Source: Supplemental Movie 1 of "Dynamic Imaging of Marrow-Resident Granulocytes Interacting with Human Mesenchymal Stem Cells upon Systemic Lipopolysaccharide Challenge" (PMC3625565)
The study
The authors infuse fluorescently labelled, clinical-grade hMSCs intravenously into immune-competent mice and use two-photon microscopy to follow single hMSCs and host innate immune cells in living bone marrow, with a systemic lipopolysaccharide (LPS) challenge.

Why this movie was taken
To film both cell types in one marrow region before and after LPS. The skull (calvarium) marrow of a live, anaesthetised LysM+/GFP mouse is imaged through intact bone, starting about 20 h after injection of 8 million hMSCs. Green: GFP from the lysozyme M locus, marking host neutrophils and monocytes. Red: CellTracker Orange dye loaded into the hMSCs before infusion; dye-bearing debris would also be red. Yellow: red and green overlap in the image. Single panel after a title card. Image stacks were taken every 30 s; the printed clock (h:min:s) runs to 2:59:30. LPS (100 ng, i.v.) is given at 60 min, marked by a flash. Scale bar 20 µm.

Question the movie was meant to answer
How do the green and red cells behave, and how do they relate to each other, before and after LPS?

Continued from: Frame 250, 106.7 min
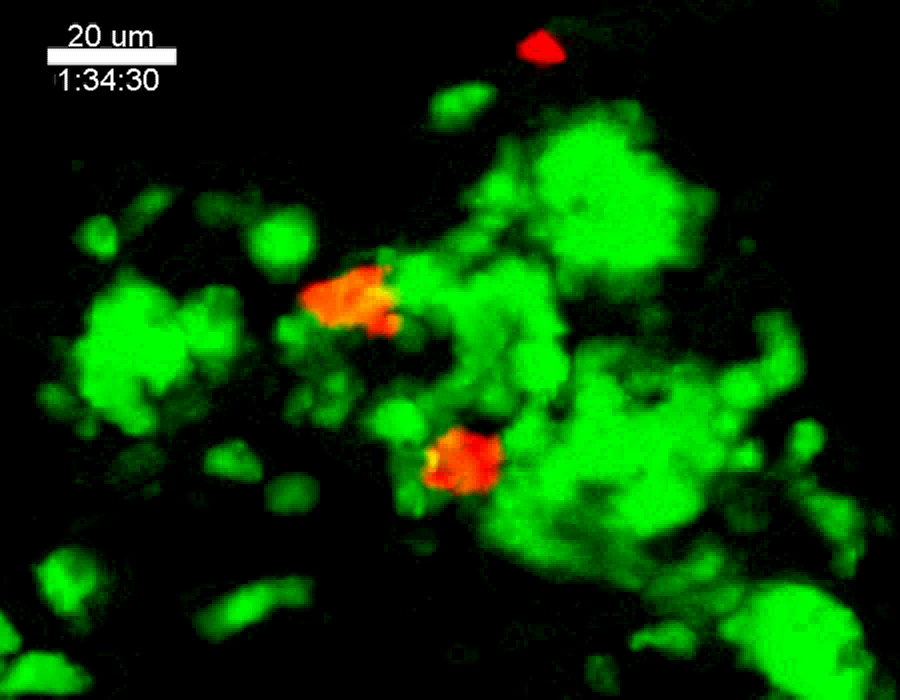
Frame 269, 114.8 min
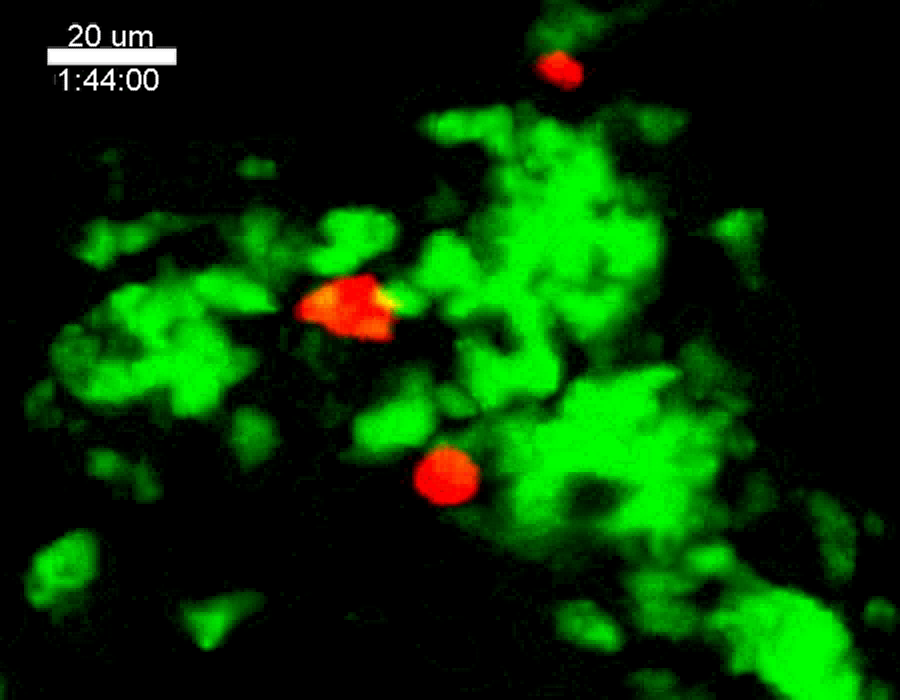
Between 34 and 44 min after LPS, the LysM-GFP myeloid cells keep speeding up, partly dispersing and regrouping, so the denser clusters of the last interval were not a lasting LPS-induced swarm. Their edges now shift about 1.6 µm/min, roughly half again the baseline. The flank mass loosens into separate cells, mainly after 1:41:00, and the upper mass opens, then spreads until it nearly joins the central cells at 1:44:00.

The area they occupy falls by about a tenth, mostly on the side of the reserve holding the upper mass and lower cluster. Some cells may be entering sinusoids, but cells leaving the imaged depth or packing on top of one another would look the same, and no vessel is marked here.

The human material is becoming less covered. The cord CellTracker body loses its GFP overlap, keeping only a thin edge at 1:41:00, and rounds from a ragged 12 µm shape into a smooth 10 µm sphere. It could be a cell losing adhesions or dying, a shape regained as myeloid cells slid off, or a body tilting in depth; engulfment by a GFP-bright phagocyte now looks unlikely. The reshaped body stays angular and about 15 µm long while its overlap retracts to the tip touched by one small myeloid cell, again favouring contact. Dim myeloid cells reach the isolated body from about 1:41:00 with hardly any overlap.

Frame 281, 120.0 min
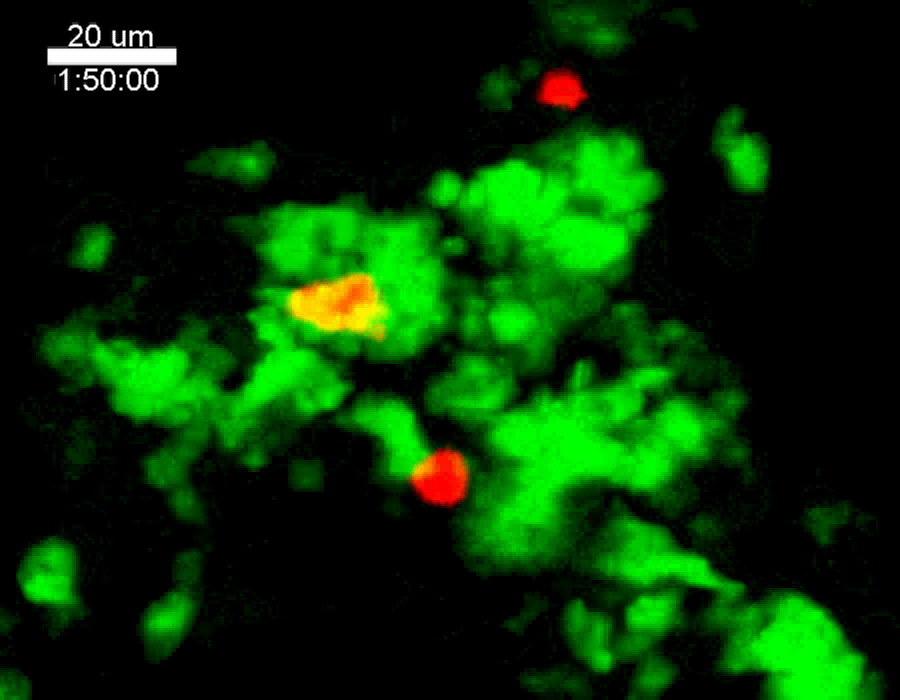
Between 44 and 50 min after LPS, the LysM-GFP myeloid cells converge on the reshaped CellTracker body, the clearest gathering centred on human material so far. Until 1:46:00 the body has only separate neighbours. From 1:47:00, cells from the loosening flank mass extend toward it while others close in from the opposite side, and by 1:50:00 a nearly continuous mass about 30 µm across surrounds it. GFP overlap spreads from patches to almost the whole body, mostly in the last 2–3 min, so the uncovering I described has reversed.

The gathering coincides with rising motility: edges shift about 1.7 µm/min, more than one and a half times baseline. LPS-primed neutrophils may be swarming toward signals from a damaged hMSC or its debris, relayed by LTB4, which amplifies such recruitment in other tissues (PMC9038224). The body still measures about 15 µm, however, so several cells are probably covering it rather than one swallowing it, and similar overlap occurred before LPS.

Meanwhile, one myeloid cell extends a process to the cord body, overlapping only its edge; that body measures about 9 µm. The isolated body gains at most a trace of overlap, so the response remains selective.

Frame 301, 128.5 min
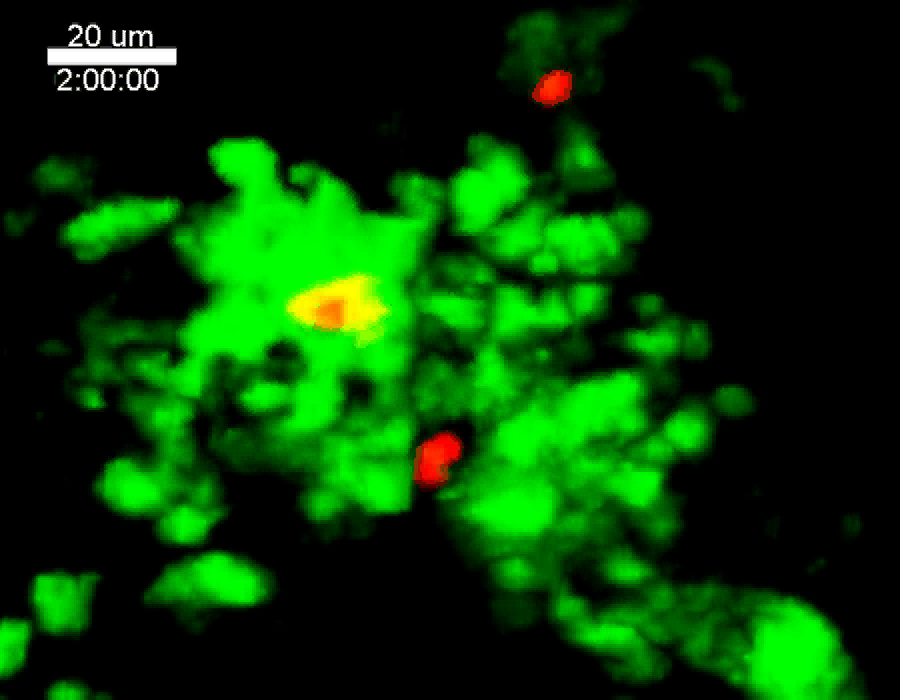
About an hour into LPS, the LysM-GFP myeloid cells build the convergence on the reshaped CellTracker body into a sustained swarm-like cluster. Cells close around it by 1:53:30, and the mass then keeps growing to nearly 40 µm across by 2:00:00, with looser cells linking it toward the cord body. Meanwhile the upper mass breaks into separate cells from about 1:55:00. Myeloid cover thins on that side of the reserve as it thickens around the reshaped body and its flank, so local redistribution probably supplies recruits. The cells' edges now shift about 1.9 µm/min, nearly twice baseline, so faster crawling could feed the cluster, perhaps guided by LTB4 or chemokine relay. Timing fits LPS, but one site cannot prove it.

GFP covers almost the whole body from 1:53:30, leaving only a small less-covered patch at 2:00:00. It stays about 15 µm long without clear fragmentation, so encasement by several cells is better supported than ingestion.

The cord body, largely uncovered, becomes a narrow and then notched shape, possibly squeezed between the clusters or tilting. The isolated body is briefly overlapped by a dim myeloid cell at 1:59:30 but is free again by 2:00:00, so recruitment stays selective.

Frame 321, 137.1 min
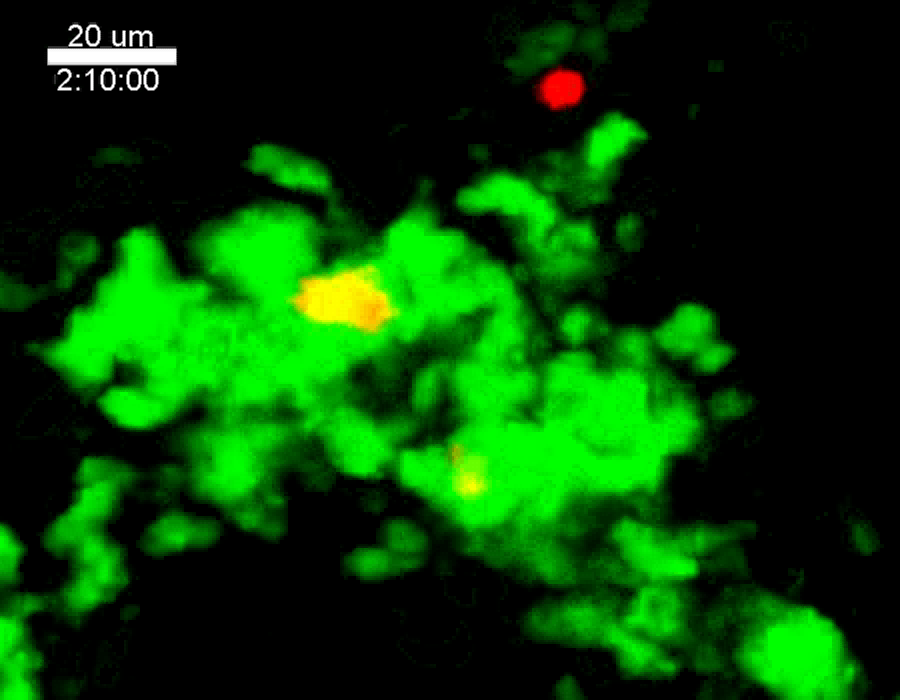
Between 60 and 70 min into LPS, the LysM-GFP myeloid cells engage a second piece of human material, moving at about twice their baseline rate (edges about 2.3 µm/min). GFP overlap starts on the side of the cord CellTracker body facing the lower cluster, covers about half of it by 2:01:30, fluctuates, and spreads across it by 2:07:00. The body's visible dye then flickers: it narrows to about 5–6 µm at 2:08:30, widens again at 2:09:00, and dwindles to two small specks inside a consolidated myeloid mass by 2:10:00. Phagocytes may be fragmenting and ingesting it, but the brief recovery favours burial beneath moving bright cells or a shift in depth, so its reappearance would be decisive.

The reshaped body stays about 15 µm long and almost wholly GFP-overlapped. Its surrounding swarm extends sideways and opens gaps near it from 2:08:30, so the cluster is no longer centred on it and recruitment may be easing or moving.

The isolated body is not ignored. Dim myeloid cells overlap most of it from 2:07:00 to 2:08:00 and withdraw by 2:09:00, leaving a GFP-free body about 7 µm across. It is therefore reachable, but contact does not last.

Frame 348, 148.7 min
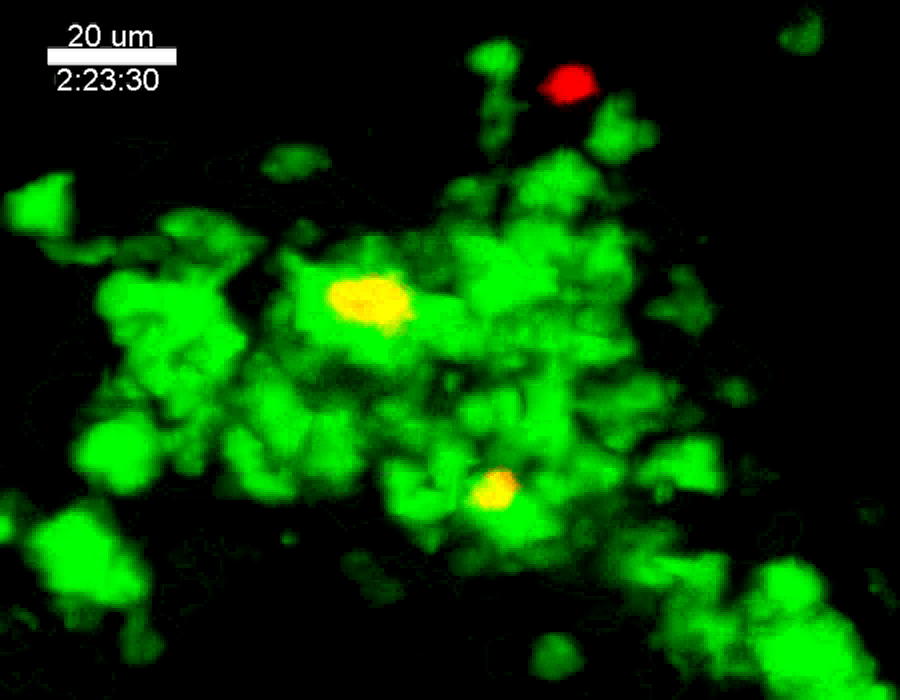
The cord CellTracker body survives its apparent disappearance, which argues that it was hidden rather than broken up. Its visible dye keeps flickering, recovering by 2:10:30 and shrinking to a sliver again at 2:12:00, before it returns as a compact 7–8 µm body by 2:14:30. It persists to 2:23:30, when one edge shows less GFP. Burial beneath myeloid cells or a shift in depth fits, although whole dye-bearing material inside a phagocyte remains possible.

About 70–84 min after LPS, the swarm around the reshaped body redistributes while its cells move faster still, their edges shifting about 2.6 µm/min, well over twice baseline. LysM-GFP cells on its flank separate into a distinct mass, while others form a broad, gapped network between the two covered bodies. Local attractants may be becoming multicentric as LPS raises motility overall, but the total myeloid area stays level, so there is still no clear net loss to blood. The reshaped body's tip toward the flank is less covered at 2:12:00–2:19:00, then largely re-covered, suggesting that its covering cells move; it measures 13–14 µm at the end, without clear fragmentation. Myeloid cells flank the isolated body by 2:23:30, yet it shows essentially no overlap.

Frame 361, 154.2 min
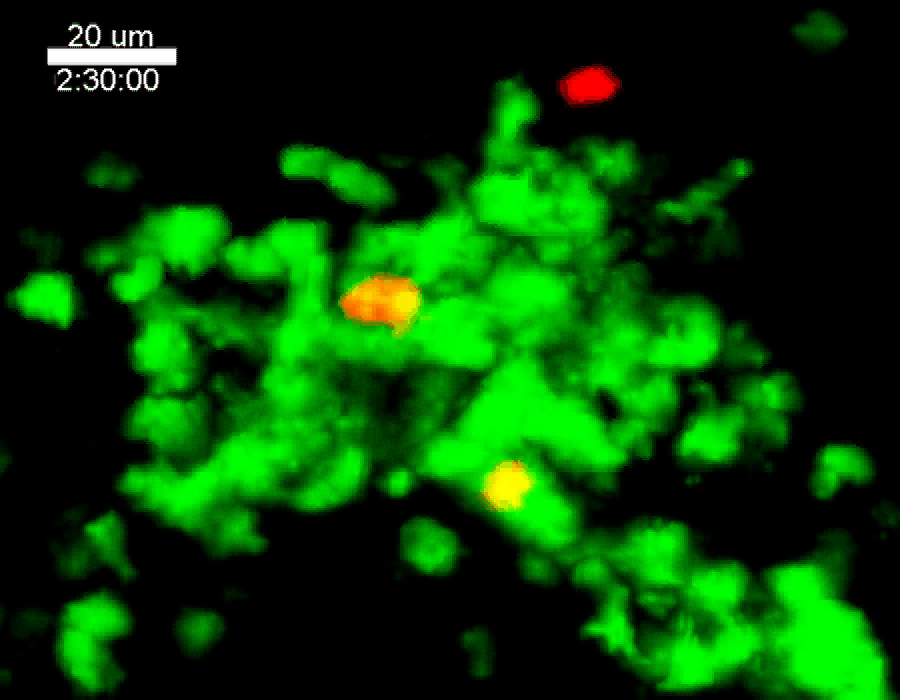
About 84–90 min after LPS, the LysM-GFP swarm keeps dispersing into individually moving cells, now at their fastest: their edges shift about 2.9 µm/min, more than two and a half times baseline. The dispersal is therefore turnover among highly motile cells, not a return to rest. The flank mass stretches into a band by 2:24:30 and splits by 2:25:30. Its cells scatter, many elongated, and then partly reconnect as a gapped ring by 2:30:00. The central mass instead tightens through 2:27:00–2:29:00 before opening too. Such asynchronous turnover fits shifting local attractants, with LPS probably sustaining the motility, better than coordinated exit into blood.

The reshaped CellTracker body loses GFP overlap first at its flank-facing tip, from 2:25:30. Overlap briefly recovers, then thins across most of the body, staying strongest on the side toward the central mass. The body remains about 13 µm long, which supports temporary encasement over ingestion.

The cord body stays 7–8 µm wide and becomes almost wholly GFP-overlapped again. One myeloid body stays against it while other neighbours change, so adhesion or partial uptake is possible. The isolated body remains GFP-free.

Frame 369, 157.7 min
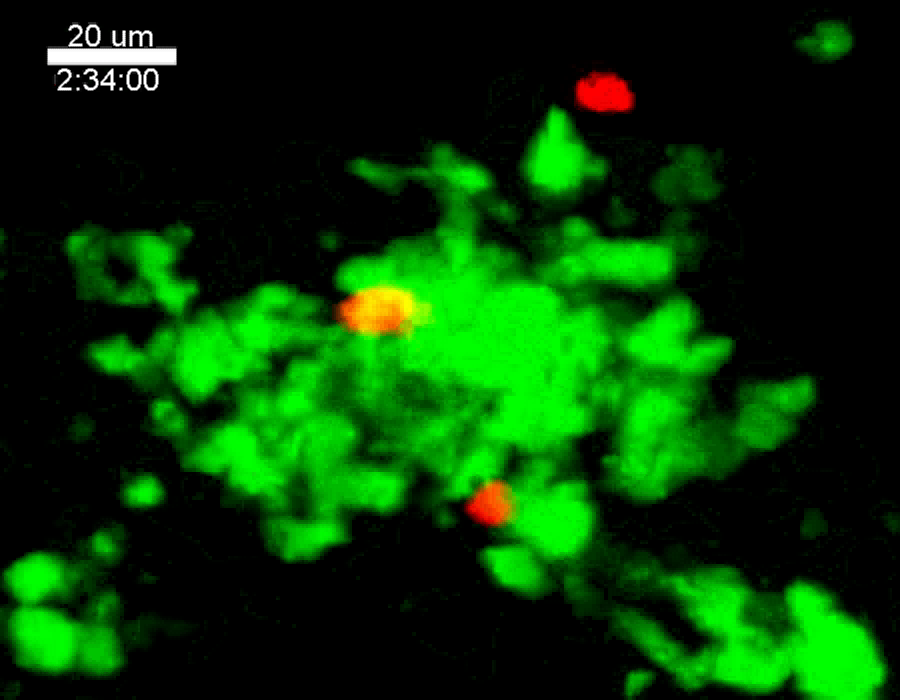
About 90–94 min after LPS, the LysM-GFP myeloid cells uncover the cord CellTracker body again, which argues against the partial uptake I raised last time. Its GFP overlap thins unevenly, and the dye narrows to a sliver at 2:32:00. By 2:33:30–2:34:00 a compact body about 7 µm across emerges largely uncovered, with a bright myeloid cell still at its side. Dye held inside a GFP-bright phagocyte should have stayed overlapped, so persistent adhesion with cells sliding over it fits better.

The reshaped body cycles independently: myeloid cells cover nearly all of it from 2:31:30 to 2:32:30, then withdraw from its flank-facing tip. It stays about 12–13 µm long, again favouring temporary encasement.

Around it, the ring on its flank closes into a mass by 2:31:30, then loosens, while central cells consolidate into a dense cluster between the two bodies. Local attractants probably sustain this turnover. The upper mass thins, and one teardrop-shaped cell ends pointing toward the isolated body, which remains GFP-free.

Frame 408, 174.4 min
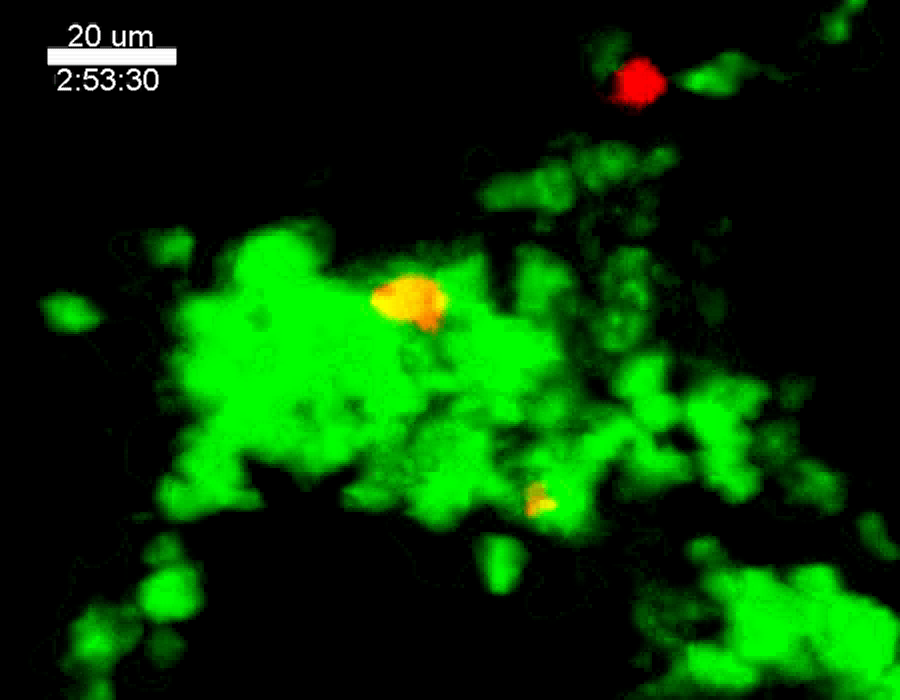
From 94 to nearly 114 min into LPS, the LysM-GFP myeloid cells shift their gathering back to the flank of the reshaped CellTracker body, while their motility eases slightly (edges about 2.5 µm/min) but stays more than twice baseline. From 2:34:00 to 2:44:00 that flank holds a shifting network of separate, often elongated cells. They draw together from 2:47:00, and by 2:53:30 form a nearly solid mass over 30 µm across, while the central cluster opens. Local attractants such as LTB4 could renew such swarming, but the mass lies beside the human material rather than centring on it.

The reshaped body's exposed tip is uncovered and re-covered repeatedly, and most of its dye ends overlapped with GFP at about 12 µm long, so cover remains changeable. The cord body cycles too: mostly uncovered at 2:36:30, covered and only about 4 µm across at 2:38:30–2:40:00, larger again by 2:46:30, and wholly overlapped by 2:50:00 before shrinking to a ragged 4–5 µm patch. Uptake is possible, but this repeats earlier recoverable losses. All three bodies shift together, mostly through tissue drift.

The isolated body meets a passing cell around 2:38:30 and again at 2:53:30, when an elongated myeloid cell points its tip at it, nearly touching: probably renewed probing, without overlap.

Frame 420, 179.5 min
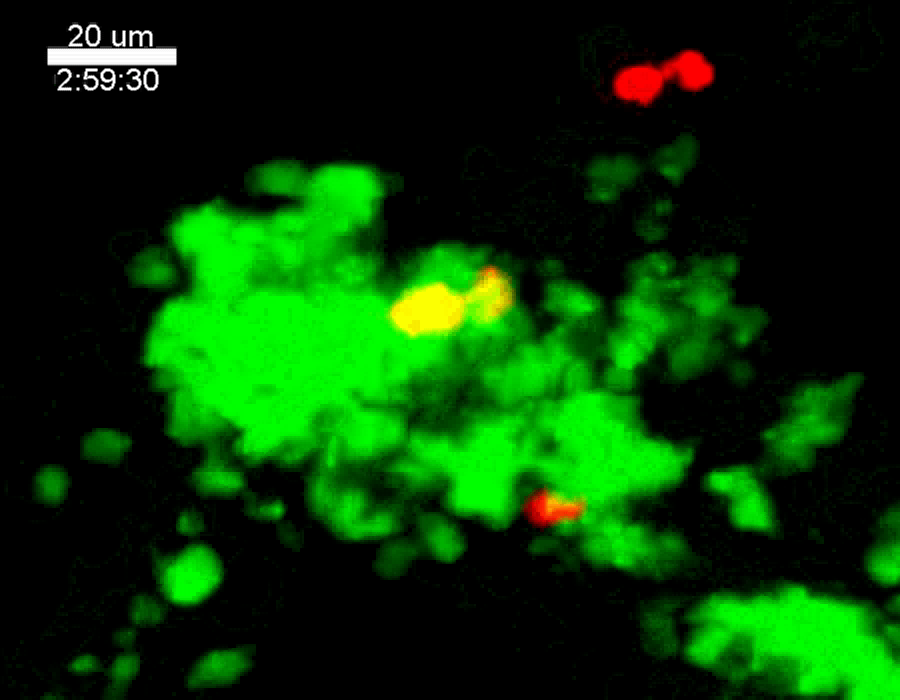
Two hours into LPS, the LysM-GFP myeloid cells still hold a solid mass over 30 µm across on the reshaped CellTracker body's flank, while central cells keep regrouping. Their edges still shift about 2.2 µm/min, twice the pre-LPS rate. The mass sends cells outward at its upper edge, so it is probably a cluster with turnover rather than a fixed aggregate.

The cord body re-emerges by 2:54:30 as two joined lobes, one inside a bright myeloid cell's outline. By 2:57:00–2:58:00 that lobe is a separate piece, about 3 µm across and some 7 µm away within GFP signal; it is no longer distinct at 2:58:30, when the body is compact and about 8 µm long with one end GFP-free. This weakens last interval's suggestion of whole-body uptake, but a phagocyte nibbling or pulling one lobe remains a real possibility.

The isolated body loses its probing neighbour by 2:54:30 and stays GFP-free. Only in the final frame, at 2:59:30, do it and the reshaped body both gain a second lobe, offset about 8–10 µm in the same direction. Simultaneous division or fragmentation is unlikely; tissue movement during the stack probably doubled them.

All three dye-bearing bodies persist, but their viability is unproven. The doubled motility is the clearest change since LPS.

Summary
Calvarial marrow keeps a motile reserve of LysM-GFP neutrophils and monocytes, whose clusters form, exchange members and dissolve. Three CellTracker-bearing human bodies and a few fragments lie among them. Before LPS, myeloid cells had already gathered near one human body (first 10 min) and on the reserve's flank (by 0:25:30). One body bent into a crescent by 0:45:30, then re-formed a compact block by 0:58:30. The injection at 60 min briefly displaced the view, which recovered within 30 s.

For about 25 min after LPS, myeloid motility stayed near baseline (cell edges shifting 1.1–1.2 µm/min). It then climbed from about 1:30:00, doubled by about 2:00:00, peaked near 2.9 µm/min around 2:25:00–2:30:00 and was still twice baseline at the end. During this rise, cells thinned on one side of the reserve and converged on the reshaped body from 1:47:00, forming a cluster nearly 40 µm across by 2:00:00. They covered the cord body from about 2:07:00, and it flickered from view before re-emerging by 2:14:30. The gatherings then dispersed and re-formed, ending with a mass beside the reshaped body. LTB4 and chemokine relay probably contribute, as in neutrophil swarming elsewhere (PMC9038224). All three bodies lasted to 2:59:30. Myeloid area ended about a seventh below its level just after LPS, too little to show clear exit into blood.

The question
Host myeloid cells crawl, cluster and touch human material before LPS, while the human bodies mostly stay lodged. After LPS the clearest change is a delayed, more than twofold rise in myeloid motility. In the study's companion movie, where LPS came at 20 min, motility rises after a similar delay (30–42 min after LPS, against about 30 min here) and therefore earlier on the imaging clock. That favours LPS over imaging time as the cause, though neither movie has a vehicle control. Contact also becomes more extensive: near-complete cover of the reshaped body from 1:50:00 and of the cord body from about 2:07:00. Covering before LPS was briefer but could be just as complete. The isolated body is covered only for moments (0:38:00, 0:43:00, 1:59:30, 2:07:00–2:08:00). Uncovering at 2:33:30–2:34:00 favours transient encasement over whole-body engulfment; nibbling remains possible. Dye and GFP overlap alone cannot establish hMSC viability or uptake.

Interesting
1. Myeloid cover is selective in duration. Two bodies were covered for many minutes, while the isolated one was reached repeatedly but released within about two minutes. A barrier alone does not explain this easily, although stacking in depth could mimic the brief contacts; weaker "eat-me" or adhesion signals are possible. Confidence: moderate for the difference, low for the cause. Test with vessel labelling, annexin V and a human-specific viability reporter.

2. Cells appear to move between clusters. Myeloid cover fell by about half on the side of the upper mass between 1:24:00 and 1:55:00, before it rose around the reshaped body and its flank by 2:00:00–2:10:00, and part of this reversed by 2:40:00. Clusters may share a limited pool of cells. The companion movie, where a vessel is visible, instead loses about half its myeloid area by 2 h after LPS, so regions may differ in exit. Confidence: moderate for the timing, low for the exchange. Test by photoconverting single clusters, with saline controls and LTB4-receptor blockade.

3. Small dye pieces may be the part that phagocytes take. Fragments lie in GFP signal at 0:03:30–0:09:00 and 2:57:00–2:58:00, and in the companion movie a small dye piece moves together with a single LysM-GFP cell along the vessel; elsewhere, complement helps monocytes ingest MSCs (PMC6763726). Apparent body size is a poor guide: the reshaped body went from about 63 to 140 and back to 75 µm², the cord body from 54 to 120 to about 30 µm², and even the isolated body varied threefold, so depth and tilt matter. Confidence: low to moderate. Test with three-dimensional volumes, dye measured inside GFP cells, and membrane-labelled hMSCs.

